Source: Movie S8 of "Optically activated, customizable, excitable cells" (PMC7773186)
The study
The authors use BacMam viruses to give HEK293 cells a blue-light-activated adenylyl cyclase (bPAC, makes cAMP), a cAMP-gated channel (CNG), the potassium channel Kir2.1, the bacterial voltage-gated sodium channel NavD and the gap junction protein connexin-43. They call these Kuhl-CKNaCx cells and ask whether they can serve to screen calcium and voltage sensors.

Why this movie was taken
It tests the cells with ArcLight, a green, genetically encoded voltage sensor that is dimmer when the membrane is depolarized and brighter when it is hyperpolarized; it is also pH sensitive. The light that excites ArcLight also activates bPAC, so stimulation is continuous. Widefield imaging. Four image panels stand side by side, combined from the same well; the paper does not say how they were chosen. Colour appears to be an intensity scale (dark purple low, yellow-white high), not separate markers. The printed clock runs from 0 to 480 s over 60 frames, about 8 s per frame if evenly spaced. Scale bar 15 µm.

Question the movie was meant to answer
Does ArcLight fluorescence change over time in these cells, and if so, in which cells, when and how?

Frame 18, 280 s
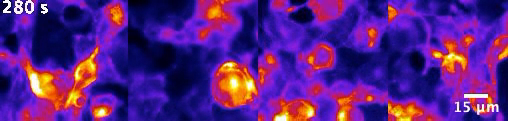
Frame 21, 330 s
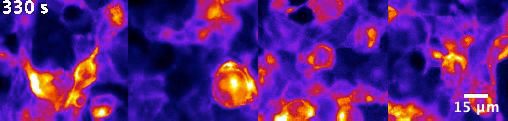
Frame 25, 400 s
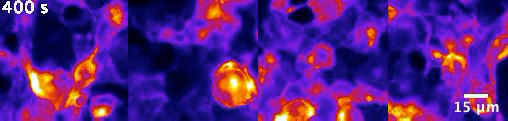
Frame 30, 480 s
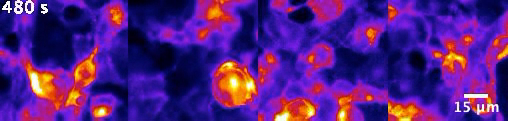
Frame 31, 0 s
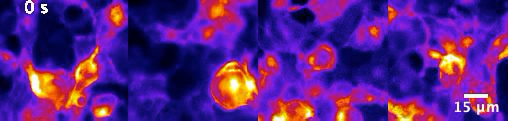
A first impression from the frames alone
Three cells in two panels dim in the same sampling interval, while a bright cell touching one of them does not. Seen: between 380 and 400 s the ring-shaped cell's rim and interior, its small neighbour and the angular cell each lose about a tenth of their displayed ArcLight signal, with outlines nearly unchanged. The bright cell touching the angular one and the large round cell stay level. Known: connexin-43 can share current and ArcLight dims on depolarization. Inference: a regenerative depolarization may have passed through part of the sheet and skipped poorly coupled cells, or a common trigger may have tipped cells that were already close to threshold. If the panels were recorded separately, the coincidence would instead point to chance or to something fixed in the recording schedule.

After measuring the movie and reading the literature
Neighbouring cells dim together; link between panels unproven
In light-driven engineered kidney cells carrying a voltage-sensing protein, one patch of touching cells and one cell elsewhere dimmed by about a tenth in the same 20 seconds; the touching cells may share current, but the match between the two places was seen once and could be chance.

What the claim most needs is missing: no control without coupling, no position for panel 3, and no fast sampling there. Cause is untested. The dimming itself is real. Between 380 and 400 s, 3 of 3 named cells fall by 10-13% in one step, while 2 of 2 named non-responders move by less than 1%. It is one event, because the file plays the same sequence twice.

Three panels are crops of the S6 recording at 5 s per frame. There the angular cell ramps down from 380 to 410 s and stays low, while the bright cell touching it does not follow. Display or splice faults are thus unlikely. Panel 3 was not found in S6. Its background flicker matches the other panels and S6, so it was probably recorded at the same time, at an unknown distance; one known S6 panel gave only a weak match in that last test.

Two coincidences must be separated. Inside panel 3, the ring cell, its neighbour and a flat cell the reader missed form one connected dimming region. Electrical coupling would give this, and I put it near one half, from one patch. Three measurements speak against it: drops in S6 are mostly compact, with surroundings hardly changed; the flat cell's right part recovers while the ring stays low; and the flat cell's absolute loss fades smoothly from its bright spot, as stray light would.

Between panels 1 and 3 I favour chance, at about 70%. Drops in S6 are scattered, the field median is flat near 390 s, and 0 of 12 other drops I accepted lie within 16.5 s of the angular one. One further candidate then looks like movement. Some pair among five events shares an interval about 31% of the time. For a crop named in advance the figure is only 4-5%, so chance is the likelier reading but not shown.

The paper reports slow depolarizations and plots three single cells, not this coincidence. It says connexin-43 improves coordination, yet its wells without added connexin are also active and burst after light, and the ArcLight wells had a low dose. Synchronized gap-junction activity in excitable HEK cells is published. What remains is one low-resolution case of a known kind. Dimming is read as depolarization, although ArcLight also responds to pH. The uncropped recording, then fast imaging with carbenoxolone, would decide.

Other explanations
Wave through the sheet linking panels 1 and 3: about 7%. For: propagation through gap junctions is published for related cells; same recording likely; ground between unseen. Against: no front in S6; 0 of 12 other S6 drops near 390 s; the decline takes about 25 s.
Common trigger tipping near-threshold cells: about 13%. For: angular and ring cells drift down beforehand; light is continuous. Against: S6 median flat and 0 of 12 other drops near in time; the small S6-wide blip near 390-395 s (+0.7 to +1.3%) is a brightening.
Artefact (illumination, focus, drift, splice, encoding): about 3%. Against: level neighbours, drift of at most about 0.02 px at that step, S6 ramp in separate encoding.
The above with chance are alternatives for the coincidence; the remainder (about 7%) is unassigned. Separately, for what happens inside panel 3 or for the nature of the signal:
Optical spill making the flat cell appear to dim: about 25%. For: absolute drop falls smoothly with distance from its bright spot, -10.6 levels at the centre to -0.4 at 32-36 px. Against: relative drop stays near 8-12% out to about 20 px. Spill would leave the spot, ring and small neighbour.
pH rather than voltage: about 15%; not separable. Shared cAMP through gap junctions: possible, not separable from shared current.

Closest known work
Nearest: PMC13710161 (opened, passages): HEK cells with a sodium channel and Kir2.1; voltage imaging shows synchronized spontaneous action potentials in the monolayer, stopped by carbenoxolone. Same: excitable HEK cells acting together through gap junctions. Different: whole-field, fast, dye-based, no bPAC/CNG. Left as new here: at most one small patch with a slow ArcLight step, with no test of coupling.
PMC5291544 (opened, passages): model of Nav1.5/Kir2.1/Cx43 HEK sheets; cell variation is muted by strong coupling and matters more when it is weak. Fits patchy responders; no slow steps.
PMC5071848 (opened, passages): same NavRosD G217A channel with Kir2.1 and Cx43 gives conduction; stimulated sheets, not patches.
PMC4608135 (opened, passages): modelled two-state voltage; Kir2.1 can favour it in oocytes, but its mammalian Kir2.1+Nav1.3 example had one state. Loosely relevant.
PMC3564921 (not opened, abstract): excitable Kir2.1/Nav1.5/Cx43 myofibroblasts.
No paper found reports this coincidence; six searches of openly licensed papers only.

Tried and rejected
Splice, focus and drift at frames 24-25: rejected. Repeat at frames 54-55: same sequence played twice. Ring at the lower edge of S6 as the panel-3 ring: rejected, it brightens over 400 s and its surroundings differ. Stage jitter as proof of simultaneous panels: failed, because known-simultaneous panels do not correlate either; flicker worked between panels, less evenly against S6, where panel 1 was weak. Front in S6 at 380-410 s: none seen; the same detector does find the round-cell drop at 80 s and the star-cell drop at 255 s. The other S6 candidate at 390 s, (183,282), has a paired rise beside it, so it was read as movement and left out of the 13; if real, it would be one other drop near that time. S7 coincidence at 75 s: confounded. A patch that switches as one lasting unit: withdrawn, because the flat cell's right part recovers by frame 30.

